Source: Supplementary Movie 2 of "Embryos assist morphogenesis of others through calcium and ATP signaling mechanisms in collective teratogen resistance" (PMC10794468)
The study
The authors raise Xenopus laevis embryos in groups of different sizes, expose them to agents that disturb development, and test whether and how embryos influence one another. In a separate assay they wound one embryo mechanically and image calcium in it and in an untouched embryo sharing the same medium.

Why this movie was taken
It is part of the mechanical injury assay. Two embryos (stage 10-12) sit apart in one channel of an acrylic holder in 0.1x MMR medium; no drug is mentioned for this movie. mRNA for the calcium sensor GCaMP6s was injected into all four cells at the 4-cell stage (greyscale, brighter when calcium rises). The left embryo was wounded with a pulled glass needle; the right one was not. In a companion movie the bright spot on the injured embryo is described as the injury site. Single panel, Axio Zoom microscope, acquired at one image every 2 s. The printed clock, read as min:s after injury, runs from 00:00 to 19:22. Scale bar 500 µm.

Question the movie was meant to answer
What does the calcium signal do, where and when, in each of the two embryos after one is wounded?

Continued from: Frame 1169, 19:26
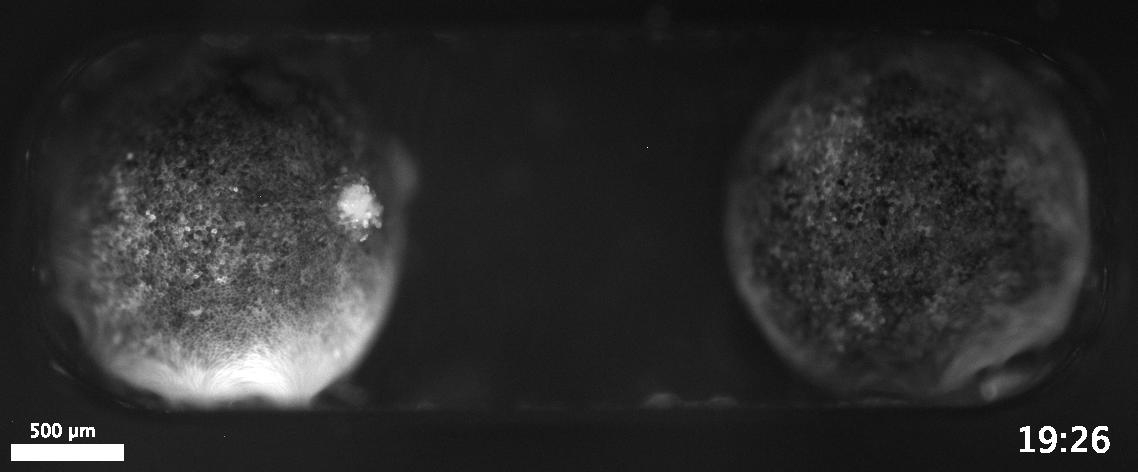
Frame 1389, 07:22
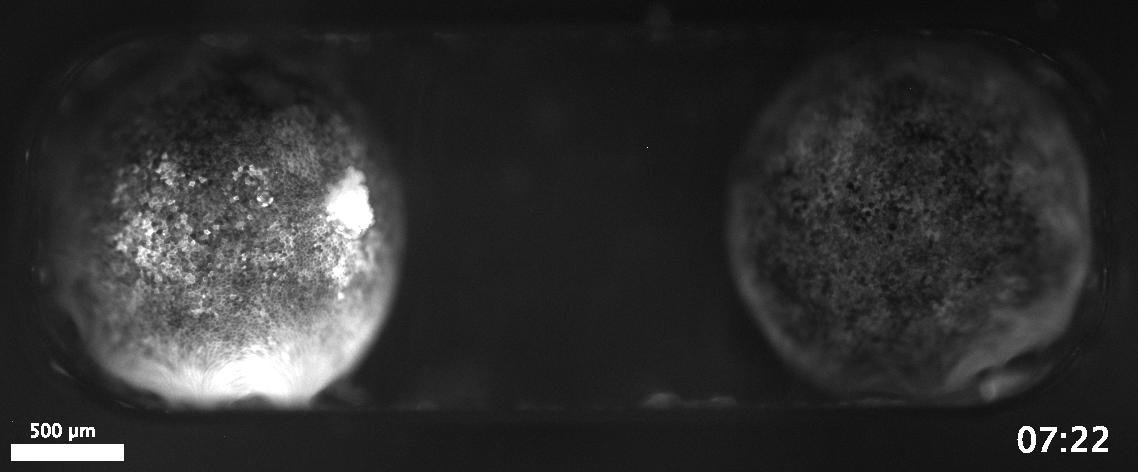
The clock has restarted, so this is the same injury response replayed, and the close sequence shows the wound re-exciting its neighbours in a series of bursts. Ectoderm at the wound's lower inner edge, dimmer after the main wave, is raised again by 03:28. That activity spreads: by 04:10 it is about 200 µm out, including the ectoderm above the wound, and by 04:40 it has reached roughly 400 µm, where it fades. A smaller burst near 05:30 stays on the flank, and a larger flare has begun by 06:45. The damaged cells therefore probably release signal in pulses about one and a half minutes apart. By 07:22 rounded lobes bulge from the wound's opposite edge, probably damaged cells losing adhesion.

A ring of cells about 0.35 mm from the wound is bright at 01:16, dim by 03:40, bright again near 04:40 and bright once more by 07:22, so the same cells can fire repeatedly, presumably after refilling their stores. In other work, repeated pulses of wound lysate given 10 minutes apart also make gastrula ectoderm contract each time without desensitizing [PMC12516192].

The second sector touches the wound flank at 01:16, then clears there while persisting toward the margin, consistent with the same outward wave. The untouched embryo remains quiet and dimmer than at 19:26.

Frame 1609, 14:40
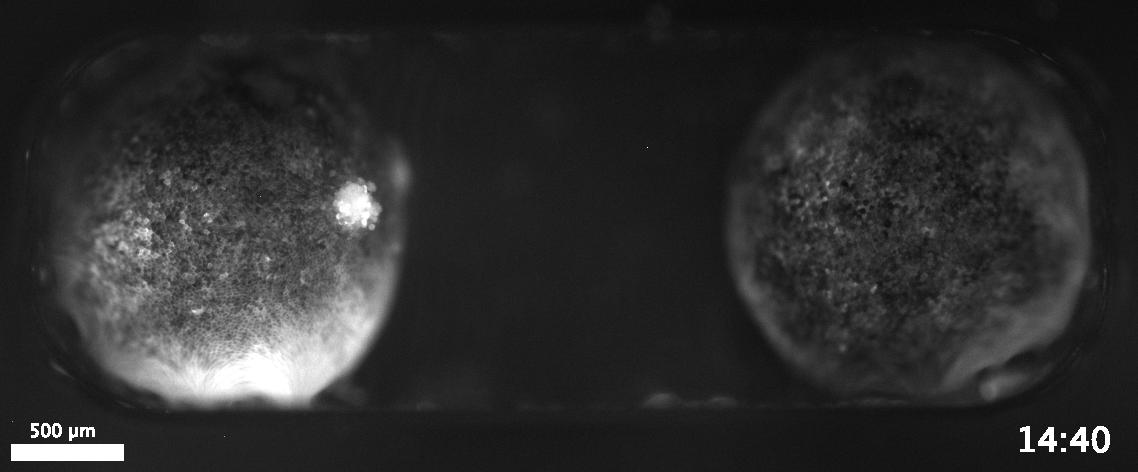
This third showing of the same response suggests that the wounded ectoderm recovers from the wound outward, because the bursts leaving the wound reach less and less far. A central group about 0.4 mm from the wound is bright in GCaMP6s at 07:22 as the wave begun near 06:40 passes, fades by 08:34 and is nearly gone by 09:46, and later bursts near 09:30 and 11:20 do not reach it. The distant group persists in thinning form to 14:40. Weakening release, earlier store emptying or clearance, or continued weak stimulation of distant cells could explain this.

The wound patch shortens from about 300 to 240 µm between 07:22 and 09:46. Its bright tip rounds up and separates as a rounded body by about 09:20, so extrusion probably contributed to shrinkage I had credited largely to contraction. The body then moves out to the embryo's edge and fades, perhaps losing sensor or leaving focus.

The untouched embryo's facing edge brightens from about 07:45 and active cells then appear progressively farther in, to about 0.6 mm by 14:15, without a sharp front; as a replay, this adds no independent support.

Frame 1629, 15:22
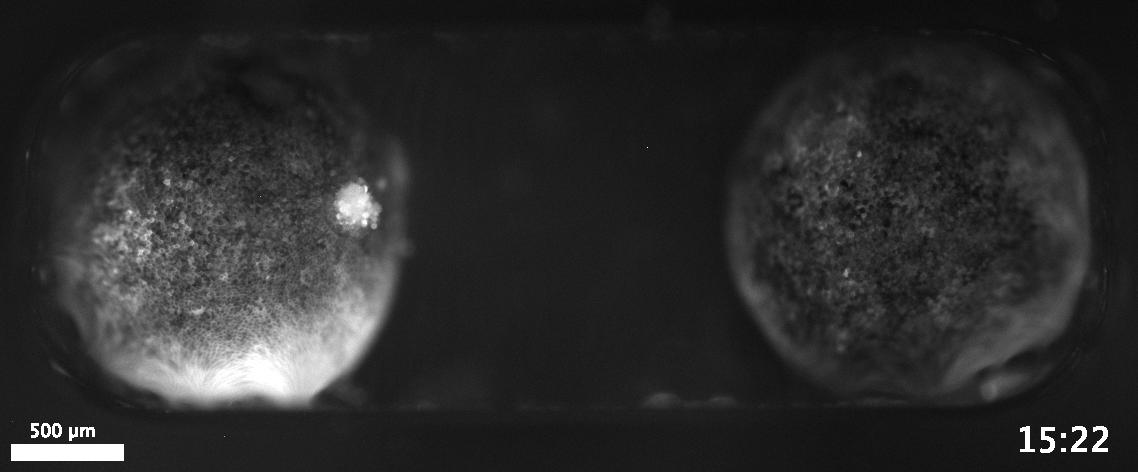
The wound is still shedding cells. A small rounded cell or cell fragment sits against the cluster's outer side until about 14:52, then separates and drifts roughly 40 µm toward the embryo's edge by 15:22, still carrying GCaMP6s. Damaged cells probably lose cadherin adhesion, round up and are carried off by slight flow or squeezed out by contraction around them; the remaining cluster stays bright. The larger body shed earlier keeps fading at the edge. Material leaving this way could release ATP or other contents into the shared medium, although no cell nearby visibly responds to this detachment.

Elsewhere this replay shows the same uncoordinated pulses: two central ectodermal cells fade by about 14:58, and one at the inner edge of the distant group peaks near 15:04. The untouched embryo's facing side dims slightly while two isolated cells brighten, so its activity fluctuates without following the shedding. A further drop at 15:22 affects the whole field and is not a calcium change.

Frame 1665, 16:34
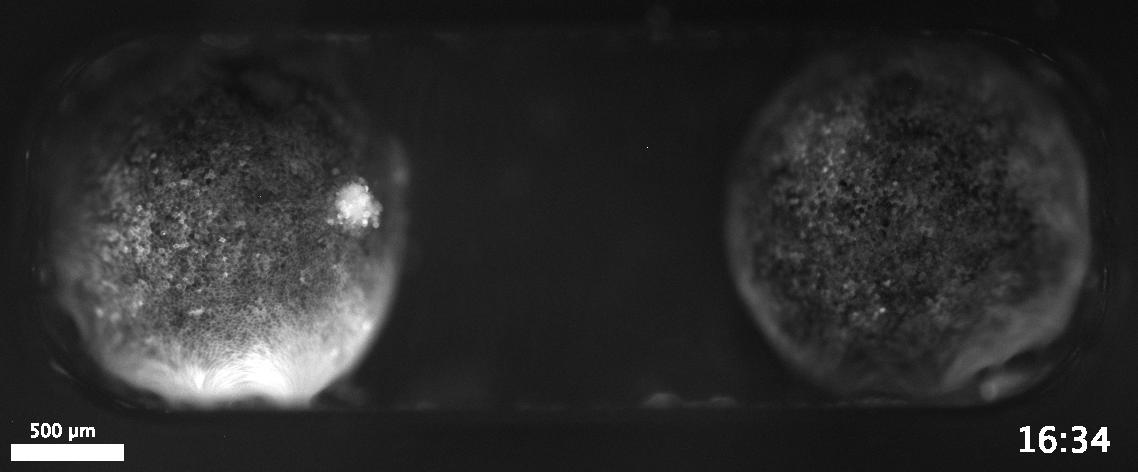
The wound's rim stays unsettled. A cell-sized, GCaMP6s-bright spot appears on its inner side by about 16:10 and is still there at 16:34 without moving, so it could be a rim cell raising its calcium or a damaged cell beginning to protrude. The piece shed earlier drifts to the embryo's edge and is no longer distinct. Lost adhesion, with contraction squeezing damaged cells out, would explain the shedding; the cluster itself remains bright but is slowly dimming.

About 0.35 mm away, the flank patches I noted at 16:32 include a ring of ectoderm roughly 60 µm across around a darker centre. The ring is a standing feature already visible before this interval, and brightens only slightly from 15:58, so a difference in sensor or pigment around one unusual cell is more likely than a new calcium event.

Distant ectoderm repeats the pulses already described, including a short row about 0.75 mm away that lights near 16:00 and persists, perhaps coupled by junctions. The untouched embryo swaps active cells without a front; as a replay, this adds no independent support.

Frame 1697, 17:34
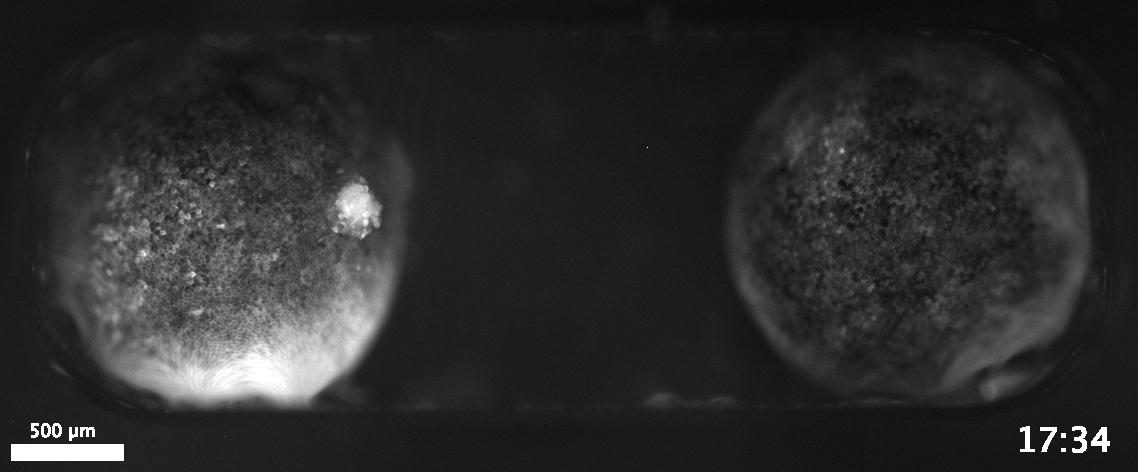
Single cells close to the wound fire briefly, but do not restart a wave. A cell-sized bright spot about 0.15 mm inside the wound lights by 16:40 and is gone by about 17:04, without moving far; a short calcium pulse in a cell near the rim fits best, though a fragment losing its sensor is possible. Another spot, on the flank about 0.26 mm from the wound, appears near 16:54, is elongated and brightest at 17:02-17:10, and is faint by 17:26; its length suggests two adjacent cells. Neighbours of neither spot follow. By 17:28 rounded bright cells stand out at the wound's lower edge, so loosening continues around its rim.

Distant ectoderm loses some of its outer bright cells by 17:04, then fires afresh: a small group about 0.75 mm away lights up and partly dims by 17:34, while the 0.6 mm pair and a single cell near 0.8 mm rise after 17:04.

The untouched embryo truly dims on its facing side by about 17:30, more than a small whole-field drop in brightness explains, except for one or two facing cells that brighten late, without spread.

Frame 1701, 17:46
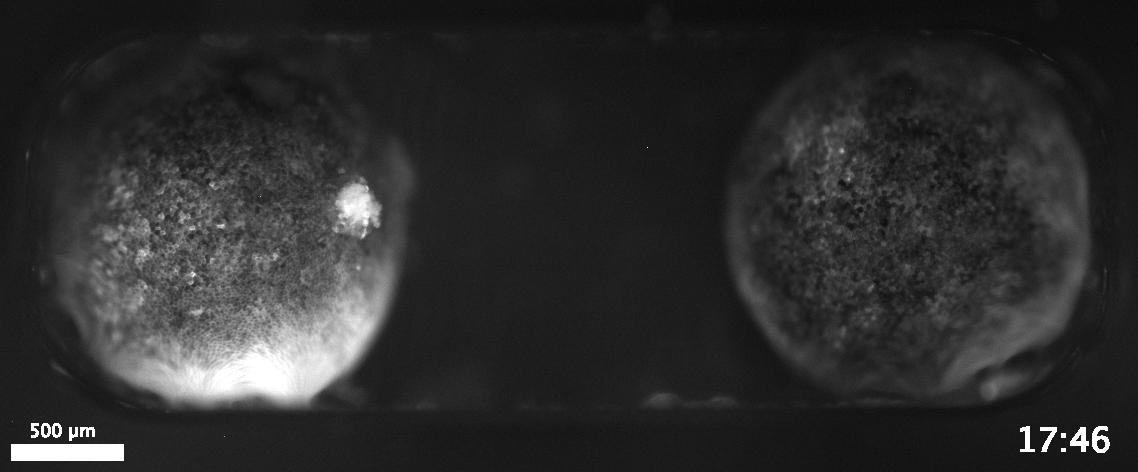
The wounded embryo's distant ectoderm is winding down its latest group of pulses, while one spot much closer to the wound lights up again. That spot sits on the flank about 0.26 mm from the wound, at the place that flashed shortly after 17:00. It is faint at 17:34 and brightens through 17:40 to 17:46 without moving. A cell raising its calcium repeatedly therefore seems likelier than a drifting shed fragment. Its neighbours do not follow, so this rise is still too weak to recruit others.

Farther out, GCaMP6s falls in the group about 0.75 mm away and in a bright cell near 0.95 mm, and slightly in the cell near 0.8 mm. A new cell beside that group lights by 17:46, and the 0.6 mm pair stays bright. Such staggered rises and falls fit independent store release and pumping.

The wound stays compact and bright, though no longer saturated as it was early on, with no clear new shedding. In the untouched embryo one facing-side cell stays lit and another begins to brighten by 17:42-17:46, without spread.

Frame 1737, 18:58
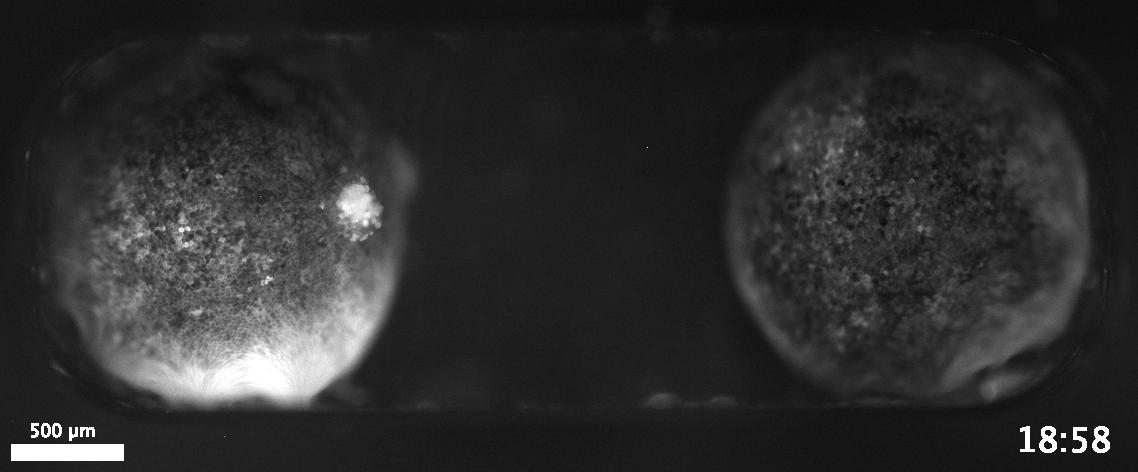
The wounded embryo's distant ectoderm fires two more local bursts, and their different build-up suggests different degrees of coupling. As the 0.6 mm pair dims by 17:58, cells about 0.8 mm from the wound join over roughly 30 s: a loose row is raised by 18:22, one member becomes very bright by 18:34, others by 18:46, and several remain lit at 18:58. By contrast, the compact cluster about 0.5 mm away is dark at 18:34, has three or four adjacent bright cells by 18:46 and is already fading at 18:58. Near-simultaneous firing there fits junctional sharing of calcium or IP3, or recent sisters; the slower group could reflect weak relay or independent store release. Neither becomes a wave.

The flank spot near the wound is gone by 18:06, after lighting twice in the same place, which favours a brief cellular pulse. The wound stays bright, with separate rounded cells at its lower edge.

In the untouched embryo, the facing-side cell seen lighting at 17:46 peaks near 18:00 and returns to baseline by about 18:44 without recruiting neighbours. Around it, the facing side brightens broadly from its low near 17:30 to its strongest level by 18:55, so the response is renewed rather than running down.

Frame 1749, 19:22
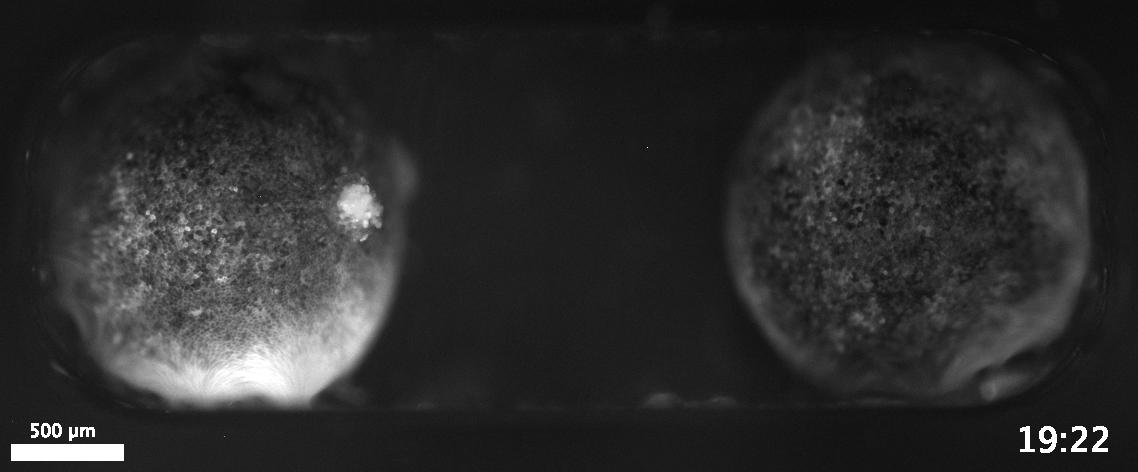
The wounded embryo's distant ectoderm is replacing one set of calcium pulses with another. The compact cluster about 0.5 mm from the wound fades by 19:10 and is nearly gone by 19:16, so its shared pulse lasted roughly 30 s. As it fades, another small group lights up by 19:10, about 0.2 mm away and 0.7 mm from the wound, and is still bright at 19:22. No visible rise links the two, so independent store release is likelier than relay, though a released messenger exciting only sensitive cells remains possible.

The very bright cells about 0.8 mm away hold until 19:16, then dim, outlasting the cluster. A single cell near 0.65 mm brightens by 19:10 and stays lit, and a pair near 0.9 mm appears by 19:22.

A small bright spot just inside the wound fades. It lies where a similar spot flashed near 16:45, so a surviving cell firing again is likelier than a drifting fragment. The wound itself stays bright. The untouched embryo shows no coordinated change; a slight drop at 19:02 affects the whole field.

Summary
Wounding tears ectodermal cells and floods them with calcium, and a signal then spreads to cells that were not torn. At 00:00 GCaMP6s is saturated over about 250 by 350 µm. A wave reaches roughly 600 µm from the wound by 01:14 and nearly stops near 800 µm by 03:38; its advance slows roughly with the square root of time, as expected of a diluting released signal, though a failing relay is possible. Cells behind the front recover within a minute or two, probably by pumping calcium into stores and out of the cell. The wound then sends out a series of weaker bursts (starting near 03:24, 05:20, 06:40, 09:20 and 11:10), which re-excite recovered cells; the 06:40 one goes farthest, to almost 600 µm. Distant ectoderm, up to about 1 mm away, then fades into asynchronous pulses, from under 30 s to more than a minute long, which continue to 19:22. The wound compacts to about 200 µm and its rounded cells stay bright, though slowly dimming, suggesting lasting calcium overload; contraction and shedding probably both shrink it. The untouched embryo brightens weakly from about 07:45 at its facing edge, and active cells then spread inward over several minutes without a sharp front.

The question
The movie answers this clearly for the wounded embryo: an immediate, lasting rise at the wound (00:00), an outward wave within minutes (01:14-03:38), repeated shorter waves (03:24-11:40), then scattered distant pulses (15:22-19:22).

For the untouched embryo the answer is partial. It shows only about one isolated cell pulse a minute through 07:20. Then its facing edge rises from about 07:45, the rise reaches about 0.25 mm in by 09:40 and 0.6 mm by 14:15, and it dips near 17:30 and is strongest near 19:00. Side, delay and inward order fit a signal crossing about 1.4 mm of medium. In a companion movie, ATP alone sends a calcium wave across an intact embryo, so ATP could be that signal, but nothing here reports it. Part of that side was already paler at 00:00, and one pair without an unwounded control cannot exclude spontaneous activity, although the quiet first 7 minutes argue against it. Small whole-field brightness steps (for example at 15:22 and 19:02) are not calcium changes. The replays add no independent evidence.

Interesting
1. Recovered ectoderm refires several times, at intervals of about one and a half to two and a half minutes. The damaged cells may release signal in bursts, or stores may refill and discharge again. I am sure of the refiring, unsure of its cause. From other work, ATP and UTP are the main contractile signals in wound lysate and act through P2Y2, also on unwounded embryos [PMC12516192]. Test with apyrase, P2Y2 knockdown, a gap-junction blocker, or removal of the wound cells before 03:00.

2. Distant ectoderm keeps pulsing until the end, sometimes as small clusters that fire together and recruit no one else. Wounding may leave these cells excitable, with coupling limited to a few neighbours. The pulses are clear, but their link to wounding is uncertain because there is no pre-wound baseline. Test by recording before and after wounding, and by tracing junctional coupling with dye.

3. The wound sheds rounded, GCaMP6s-bright cells or fragments, clearest at 09:20 and 15:22. These could carry signals into the medium, but the untouched embryo's rise begins before the first one separates, so shedding is unlikely to have started it. I am confident of the shedding, not of its role. Test by transferring filtered and unfiltered wound medium to intact embryos.

